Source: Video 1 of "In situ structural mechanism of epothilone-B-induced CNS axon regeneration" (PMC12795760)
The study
The authors grow explants of thalamus from embryonic day 15.5 CD-1 mice on electron microscopy grids or glass dishes, injure the axons, and study them with and without the microtubule-stabilizing drug epothilone B, by light microscopy and cryo-electron microscopy.

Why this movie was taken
It illustrates the injury procedure on a grid. A glass micropipette (tip about 1 µm), held by a micromanipulator on an inverted light microscope, is used on axons at 6-9 days in culture, at least 250 µm from the explant centre. Single panel, live transmitted-light view; no fluorescent marker is mentioned, so the green tint is not taken to be a label. The grid carries a holey support film. Yellow arrowheads are fixed overlays marking the initial location of the target axon. No drug is stated for this clip; in the protocol, drug or vehicle is added after the injury. The caption gives a 50 µm scale bar, but none is evident in the two frames supplied. Frame interval and duration are not stated.

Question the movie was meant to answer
What happens to the target axon, and to the grid film around it, as the micropipette is moved across the grid square?

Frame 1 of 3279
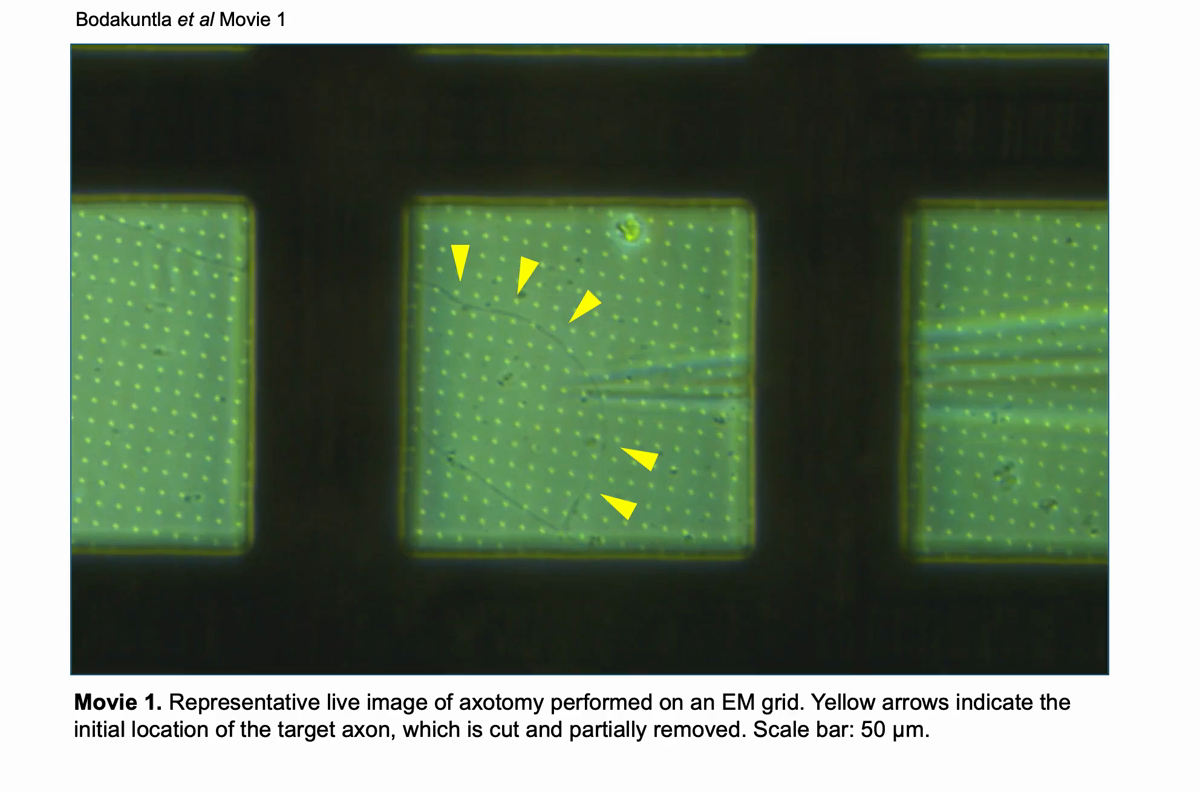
Axons that have grown out from an embryonic mouse thalamic explant are lying on the holey film of an EM grid, and the marked one appears not yet cut. Each axon is a thin tube of membrane around a core of microtubules and neurofilaments, with an actin-spectrin cortex beneath the membrane. In stretched chick sensory axons, both the microtubules and the actin-spectrin cortex carry load, and the axon is under tension even at rest (PMC7190353). Adhesions hold the shaft to its substrate against that tension.

The target axon shows as a smooth line arcing from the edge of the grid square, past the upper three arrowheads, toward the micropipette tip. Beyond the tip it is much fainter, then becomes distinct again beside the lowest arrowhead, where the short dark stretch is most likely the same axon. No gap, retracted stump or swelling is evident along the upper stretch. A second neurite crosses the lower part of the square and could serve as an uncut comparison. The film's hole lattice is regular and untorn.

The pipette tip lies close to the axon's path, but this view cannot show whether it touches. Dragging it will test whether the axon severs, stretches or peels from its adhesions, and whether the film survives for later cryo-EM. Microtubules themselves are not visible here.

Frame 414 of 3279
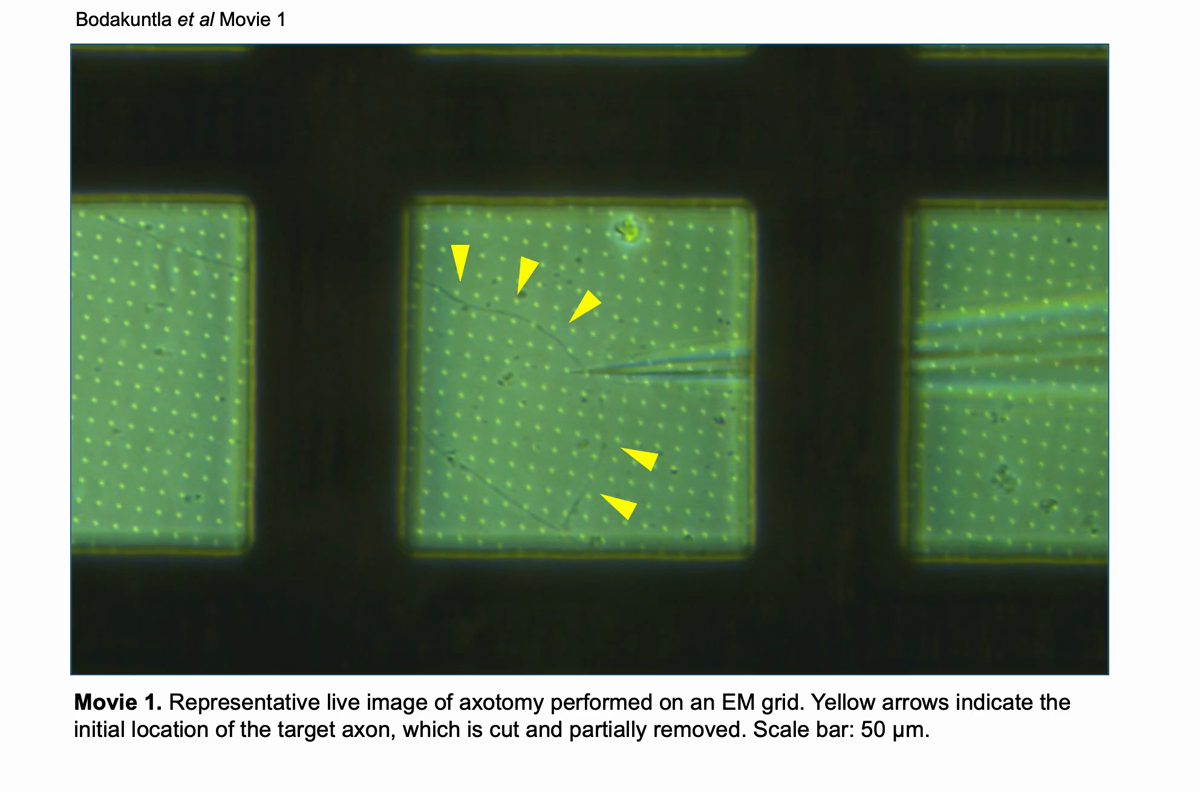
The target axon is still whole, and it keeps the same smooth arc up to the micropipette tip, with no kink, swelling or retracted end. Over this interval the tip was drawn back from the axon's path and then brought forward again. While the tip was away it uncovered the contact region, and the shaft could be followed beyond its former position and, more faintly, on toward the lower arrowheads. The axon was therefore continuous before the cut, as far as this view resolves.

The tip now looks sharper, so it has probably been lowered closer to the film, across the axon's path. If it were already pulling on a shaft held by adhesions, the axon should bow toward it or slide. The unchanged arc therefore argues against substantial loading, although light contact, or membrane damage too fine to resolve here, remains possible. The neighbouring neurite and the hole lattice have also kept their positions, so the approach has not visibly dragged or torn the film.

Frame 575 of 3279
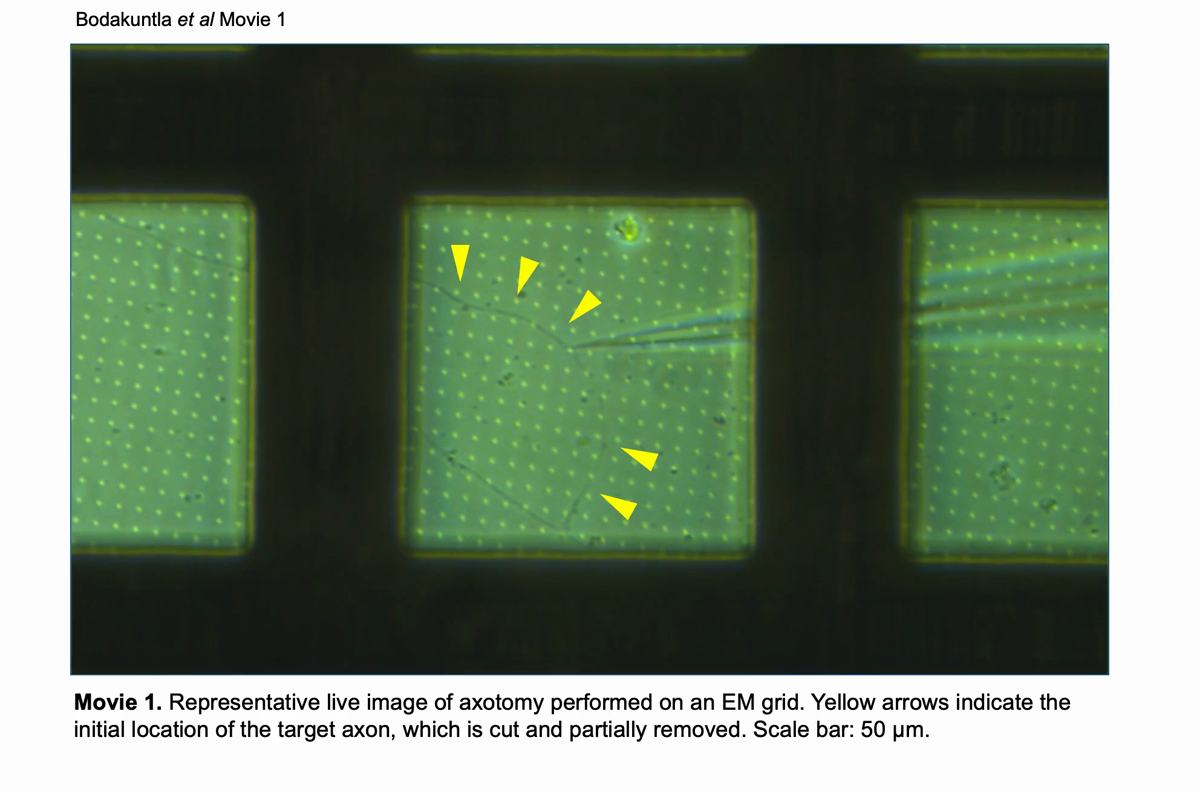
The target axon is now probably being pressed by the micropipette at one spot, with no sign yet that it has been cut. The tip moved a short way up the axon's course, early in the interval, and then held nearly still against the shaft just beyond the third arrowhead.

The axon is still in place on both sides of that contact. The upper shaft runs straight into the tip, and a short stretch continues out on the far side along the original path, thinner in appearance but not displaced. The shaft has therefore not visibly been pushed aside, peeled off or shortened; adhesions on either side probably hold it while the tip bears down. Its membrane, cortex or microtubules could already be crushed under the glass, which this view would not show.

The upper shaft keeps its arc, with no recoil or swelling, as expected if its tension is still balanced. The film's holes and the neighbouring neurite have not shifted, so any force on the axon is not visibly deforming the support.

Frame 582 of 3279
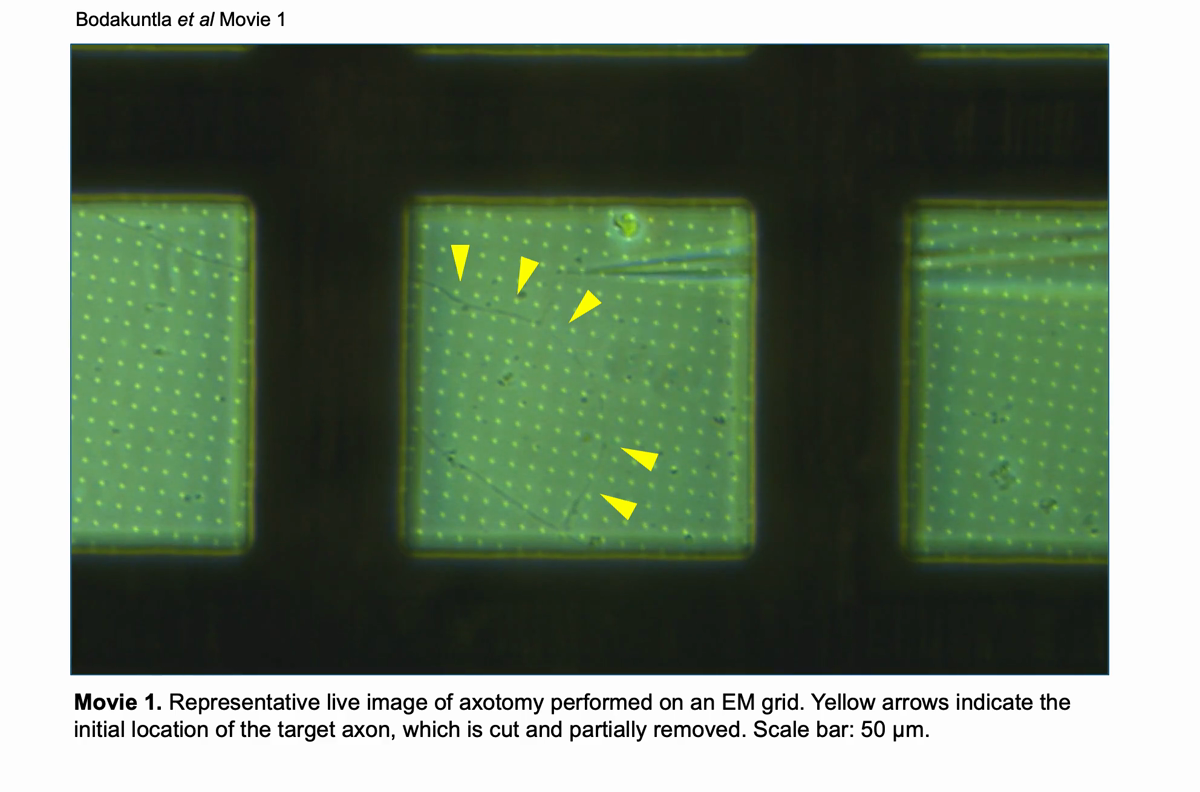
The target axon has probably been severed at the contact site, and its upper end has been dragged sideways. Within seven frames, the micropipette swept off the axon's course, and the last stretch of upper shaft went with it. The shaft now turns sharply just short of the third arrowhead, and a thin strand leaves that corner in the direction of the sweep. The strand fades before the glass, so whether it is still attached to the tip is not resolved.

The corner suggests where adhesion held: the shaft nearer the first arrowhead keeps its former path, while the part beyond the corner peeled off and followed the tip. Only a faint trace marks the old path beyond the corner, perhaps membrane left on the film. The short stretch beyond the contact site, and the fainter axon toward the lower arrowheads, stayed where they were, so the two sides have probably parted near the tip.

In other axons, a cut lets calcium enter and destabilize microtubules near the break until the membrane reseals, but none of that is visible here. The neighbouring neurite and the film's hole lattice remain in place, so the sweep displaced the axon without visibly tearing its support.

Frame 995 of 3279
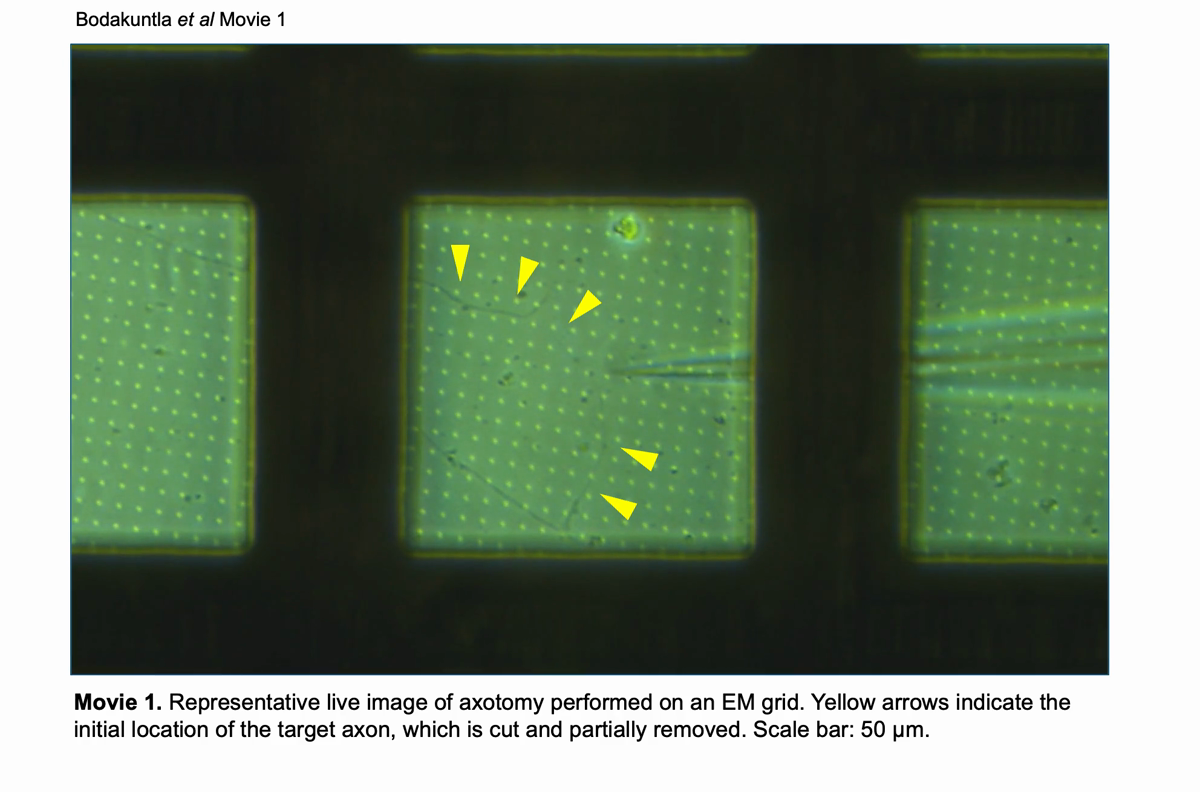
The cut axon's upper stump ends in a free hook that has begun to draw back. Soon after the sweep, the dragged end lay across the film as a clear hook, bent away from the old path. It stayed there when the micropipette moved off, so it had come free of the glass. Later in the interval its end slid back along the hook's own line, by roughly half the spacing between film holes so far, while the shaft nearer the first arrowhead kept its place.

A loose end that shortens along its own track, rather than swinging, is what retained tension should produce once the far anchor is gone. Elastic recoil working slowly against adhesions, or contraction by the axon's own actomyosin, could supply the pull; the movie does not separate them. The delay before sliding suggests that the end adhered to the film at first.

The micropipette came back across the former course and down toward mid-square. After this pass, the short stretch that had remained just beyond the contact site was no longer distinct, and a small speck lay near its line. The fainter axon farther on, toward the lower arrowheads, is still there. The stump shows no clear swelling. The neighbouring neurite and hole lattice remain in place, with no visible tear in the film.

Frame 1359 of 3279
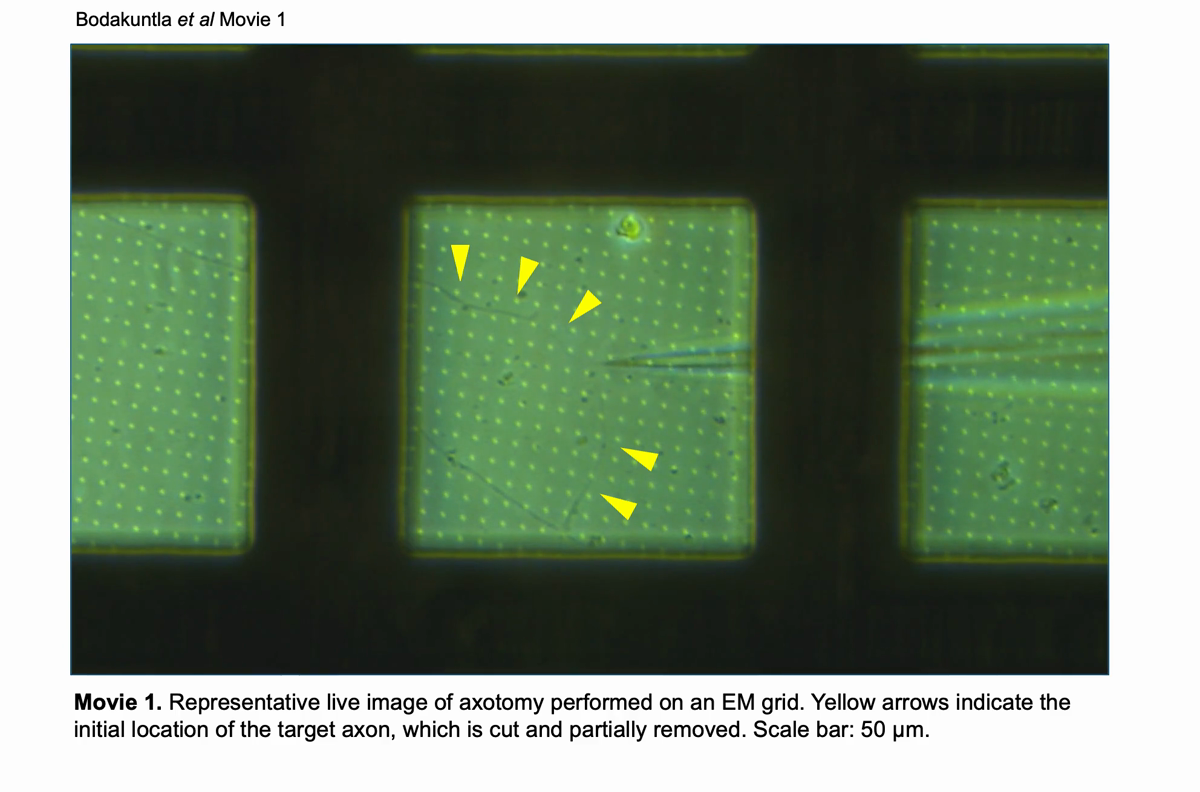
The cut axon's upper stump kept drawing back along its own line and then stopped. Its hooked end shortened by about another half of a hole spacing, for a total of roughly one spacing since the cut, and has hardly moved over the last part of the interval. A short upturned tip is all that remains of the hook, so the stump looks nearly straight because its bent part was drawn in, not because it swung back.

The micropipette moved up close to the third arrowhead and returned to mid-square during this time. The end slid smoothly rather than jumping with those moves, which makes contact or fluid drag a poor explanation and favours a pull from within the axon. The arrest could mean that its tension was spent, or that adhesions at the remaining bend now balance it. The part beneath the first arrowhead holds its place.

The stump shows no obvious bulb, so any microtubule loss or membrane resealing is below what this view resolves. No strand bridges the region of the cut. Beyond it, the fainter lower axon still runs toward the lower arrowheads, so this side has not visibly retracted or broken up. The neighbouring neurite and the film remain visibly intact.

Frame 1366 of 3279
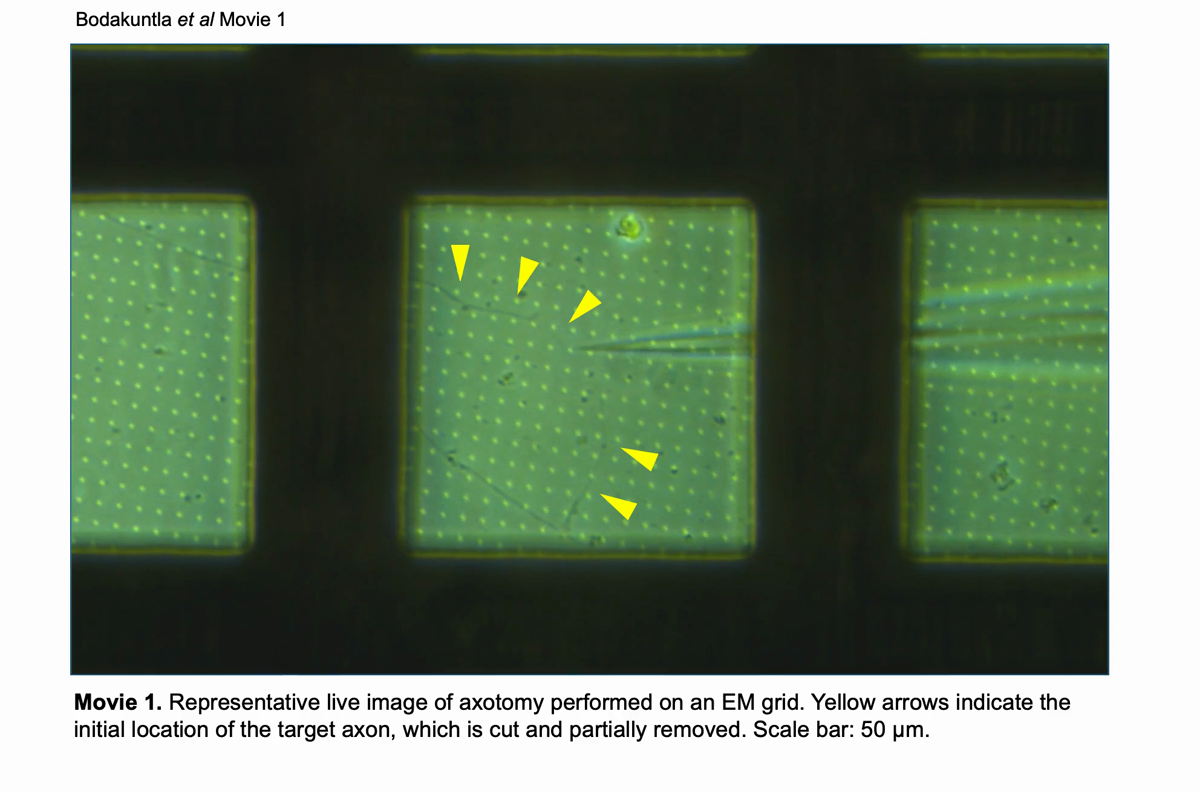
The cut axon's upper stump did not visibly respond over these seven frames. It keeps its nearly straight course and its short upturned tip, and still ends short of the third arrowhead, while the micropipette advances from mid-square toward that end, stopping short of it.

The end neither deflects nor slides as the glass approaches, which agrees with its earlier drawing-in having come from the axon rather than from fluid drag. The still stump is a poor test for a hidden strand linking it to the tip, because moving toward the stump would slacken such a strand rather than pull it.

Adhesions probably still hold the shaft nearer the first arrowhead. The interval is too brief to judge slower responses such as microtubule loss or further retraction. The neighbouring neurite, the target's lower stretch by the lowest arrowhead and the film's hole lattice also stay in place, so the tip is not visibly loading the support.

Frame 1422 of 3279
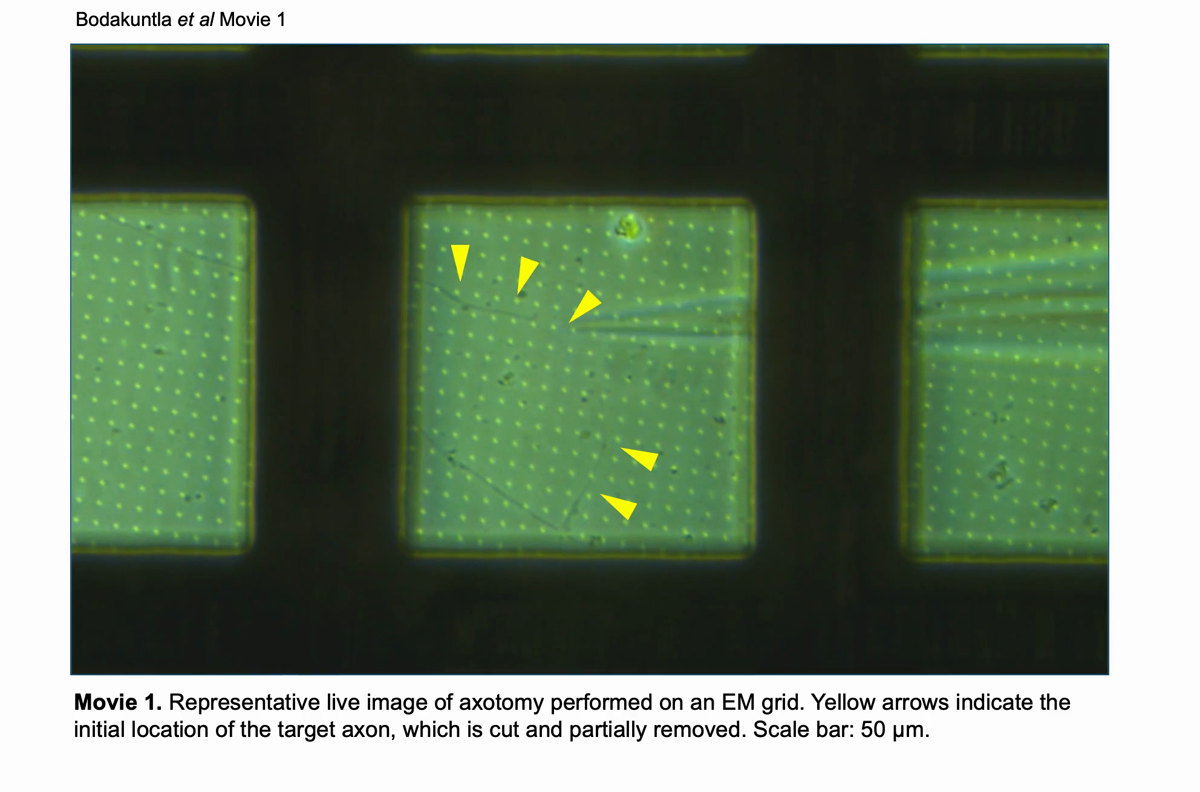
The cut axon's upper stump did not visibly respond. It keeps its course and its short upturned tip, and still ends short of the third arrowhead, with no new bend, bulb or shortening. Its retraction has therefore stayed halted. The micropipette stayed almost still for most of the interval, then late on shifted toward that arrowhead and blurred, so it has probably been lifted off the film.

Lifting is a better test of attachment than the earlier approach. A taut strand, or membrane stuck to the glass, should pull the stump's loose end upward or out of focus, and neither is seen. This makes a firm link to the tip less likely, although a slack or very thin strand would escape notice. Adhesions probably still hold the shaft nearer the first arrowhead.

The neighbouring neurite, the target's lower stretch by the lowest arrowhead and the hole lattice also stay put, so withdrawing the tip has not visibly peeled away cells or film. Any membrane resealing or microtubule loss remains unresolved.

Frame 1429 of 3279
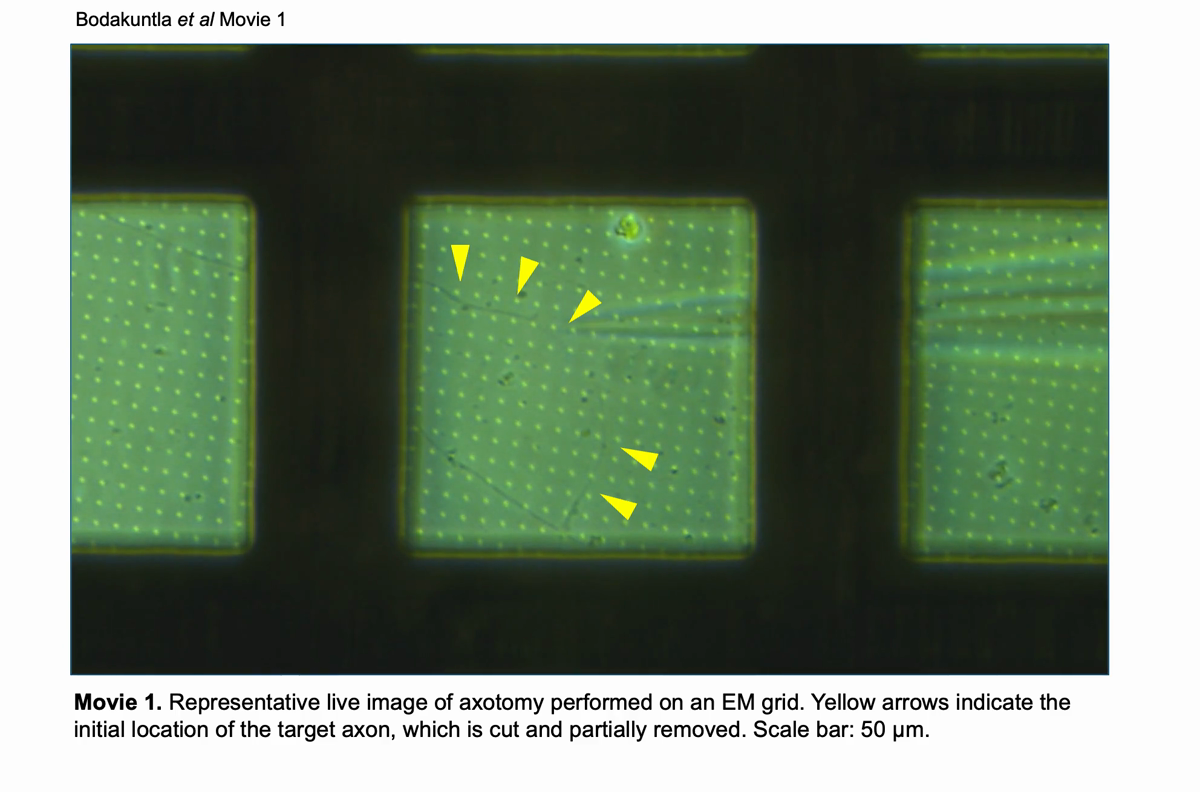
The cut axon's upper stump did not visibly change over these seven frames. Its loose end still fades out short of the third arrowhead, and the blurred micropipette stays essentially where it was, probably still raised off the film. With the tip at rest, nothing is visibly pulling on the stump, and the end neither springs back nor creeps toward the first arrowhead. Any remaining tension in the shaft is therefore probably balanced by its adhesions, at least over this brief interval.

The stillness adds little about a hidden strand to the glass, since a stationary tip does not test one. The authors' caption says the axon is cut and partially removed, which fits the missing stretch beyond the stump, but these frames do not show where that piece went. The neighbouring neurite and the film's hole lattice also stay in place.

